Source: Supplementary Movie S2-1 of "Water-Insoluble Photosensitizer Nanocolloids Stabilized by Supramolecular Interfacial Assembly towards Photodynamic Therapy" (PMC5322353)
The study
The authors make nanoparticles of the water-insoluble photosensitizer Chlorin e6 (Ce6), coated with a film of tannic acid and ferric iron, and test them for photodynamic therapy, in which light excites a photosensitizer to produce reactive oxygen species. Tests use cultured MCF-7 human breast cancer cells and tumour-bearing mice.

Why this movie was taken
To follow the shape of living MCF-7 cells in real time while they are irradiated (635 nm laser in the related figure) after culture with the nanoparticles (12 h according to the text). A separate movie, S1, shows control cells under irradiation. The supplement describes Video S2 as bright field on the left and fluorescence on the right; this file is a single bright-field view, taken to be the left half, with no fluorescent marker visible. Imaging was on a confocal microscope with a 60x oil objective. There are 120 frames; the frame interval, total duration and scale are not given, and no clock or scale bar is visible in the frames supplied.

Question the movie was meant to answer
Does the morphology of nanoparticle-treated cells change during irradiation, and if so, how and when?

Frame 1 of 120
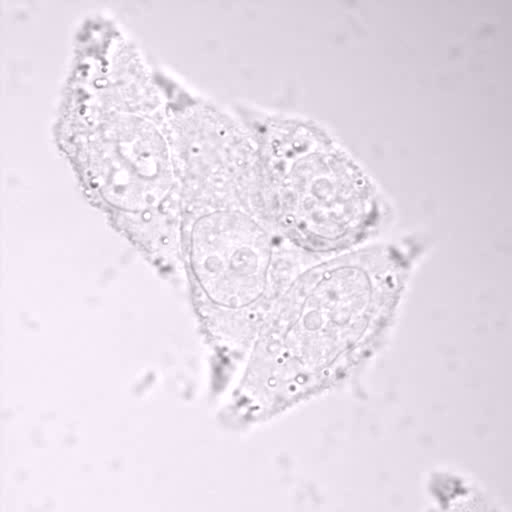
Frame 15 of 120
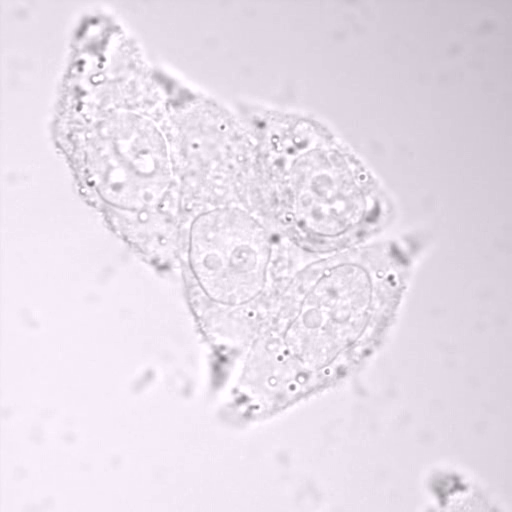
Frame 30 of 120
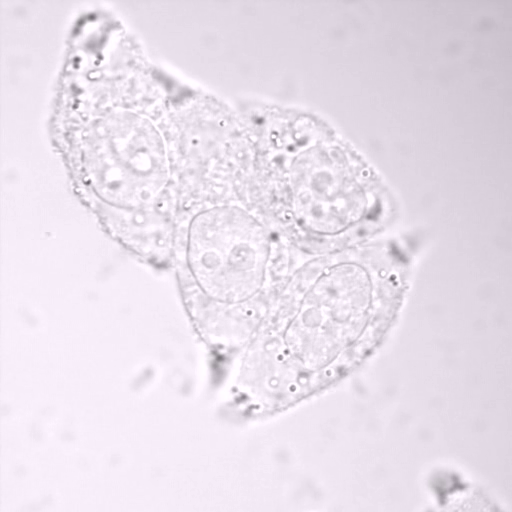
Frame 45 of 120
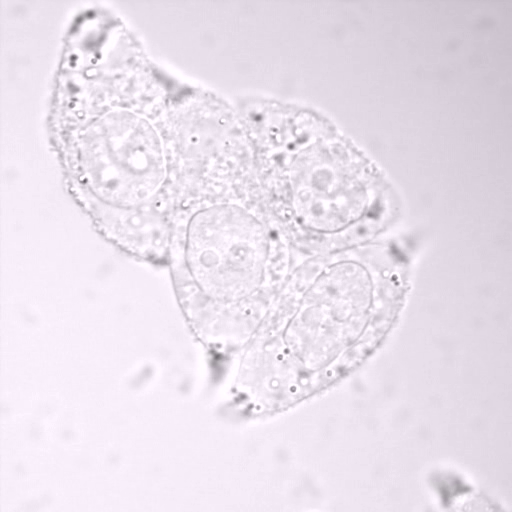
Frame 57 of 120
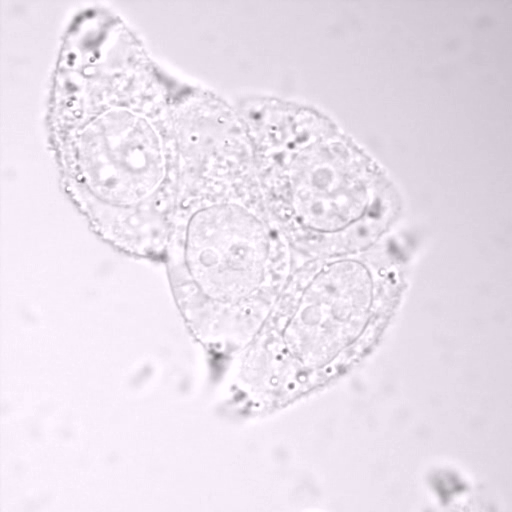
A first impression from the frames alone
The cell that expands most reverses most gently, so no common stretch limit explains collapse. The right cell visibly bulges furthest and turns without a jump. The notes put its peak outlined area at over 1.5 times its start, against about 1.2 for the lower cell and 1.27 for the upper-left cell, which both dropped abruptly. The central cell peaked lowest of the four yet also turned gently. Inference: cells may differ in membrane reserve, adhesion or size of lesion, or two different processes may operate (rupture against slow leak or regulated volume decrease).

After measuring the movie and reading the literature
Dying cells stop swelling at different sizes
In one field of light-treated cancer cells, 4 of 4 measured cells swelled until their surface fringe was nearly smooth and then shrank as blue nuclear dye signal rose in the cytoplasm, although their outlines had grown by anything from about a fifth to more than a half.

Volume, membrane tension and impermeant-dye entry cannot be measured here, and there is no second treated field. What follows is one group of four cells.

The reader's contrast is real. The companion file shows the same cells with labelled membrane and nuclei. The right cell's section reaches 1.57 times its start and turns near frame 77-78. The upper-left cell reaches 1.27 and drops at 57-58; the lower reaches 1.19 and drops at 44-45; the central reaches 1.18 and turns near 56. Both drops appear in bright field as changes local to one cell. 'Most gently' is too strong: right and central are tied.

The bright-field movie hides that the gentle cells end up like the abrupt ones. In 4 of 4, cytoplasmic blue is nearly flat before the cell's own turn and rises about 0.3 units per frame after it, and the nucleus enlarges faster. The right cell, still swelling, stays flat while its neighbours change. I favour a shared sequence, swelling then barrier failure, over rupture in two and recovery in two. The evidence has gaps: blue becomes detectable only after a third to a half or more of the shrinkage in three cells, some nuclear fits start before the turn, and Hoechst is not a strict leak marker.

Is a common limit excluded? In relative section area, the four turning points clearly differ. In other terms, no. All four cells turn when the outer rim has thinned from 7.1-7.8 to 4.4-5.0 px, close to the resolution floor. This went against my own first measure, which had suggested unused folds in the abrupt cells. The right cell may just have had more outline to gain, or flattened: its nuclear section grew 10%, and it took area from a shrinking neighbour. Smoothness is no strict trigger, since central and right lasted roughly 10-20 frames beyond the level at which upper-left failed.

Recoil speed ranks with contact, but also differs per pixel of free edge, so its cause is open. Ce6 signal does not match the order.

The control cluster changes by at most 0.6%, against 5.0% for the treated cluster by the same measure. The paper mentions swelling and collapse; Fig. 3B stops at the swollen state, and Fig. S6 shows only uptake. The nearest paper opened reports swelling and dye-marked contraction in pyroptosis; folds as a reserve are known. What is left is a small per-cell comparison. Three-dimensional volume with an impermeant dye would settle it.

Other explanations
1. Common volume or tension limit, with the right cell partly spreading or shifting in focus (0.3). For: rim widths converge in 4 of 4; nuclear section +10%. Against: section areas differ widely; smoothness is not a strict trigger. This can hold together with the explanation above.
2. Smaller lesion in the gentle cells (0.35, a version of the main explanation). For: right cell's blue onset 5-10 frames after its peak. Against: central has the steepest blue rise (0.397) yet turns gently.
3. Rupture in two cells, regulated volume decrease in two intact cells (0.1). For: two speeds; half the right cell's reversal precedes its blue rise. Against: blue and nucleus change in 4 of 4.
4. Contact with neighbours slows recoil. For: contact fraction ranks with slowness (0.28, 0.33, 0.49, 0.66; n=4, one of 24 orders). Against: the difference persists per pixel of free edge, so it is not simply less free outline. About 0.15 as cause.
5. Ce6 dose order (0.1). Red ranks right, central, lower, upper-left; reversal order is lower, central/upper-left, right. No match.
6. Segmentation, drift or splice (under 0.03): events are local and seen in bright field.

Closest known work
Nearest, opened at passages: PMC6294780, single pyroptotic macrophages swell by up to 30-50% in volume and contract after lysis, with Sytox entry. Same: swelling, then contraction with a dye sign. Differs: gasdermin pores, true volume. Left as new: a per-cell comparison of peak outline, rim smoothing and recoil speed under a photosensitizer, in 4 cells.
PMC3909012 (opened at passages): glioblastoma membrane folds unfold on hypotonic swelling and protect from lysis; differs in stimulus and in comparing lines.
PMC10657445 (opened at passages): swelling activates NINJ1, which needs a further trigger to permeabilize; no single-cell size limit in the passages read.
PMC3269420 (opened at passages): glutamate-treated neurons differ, some recovering and some apparently lysing.
Abstract only: PMC10288265 (membrane permeabilization in photodynamic treatment); PMC5682879 (death separable from lysis).

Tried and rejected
My first rim measure used a fixed brightness cutoff and suggested that abrupt cells failed with folds unused. The normalised width removes most of that difference (5.0 against 4.5-4.7 px at the turn), so I withdraw that claim; a check returned no values because of a coding fault. Stricter outline threshold: failed. Contact as a simple geometric brake: not supported. Ce6 order: no match. Illumination or focus jump: not seen. Nine literature searches found no matching single-cell comparison under photodynamic treatment.

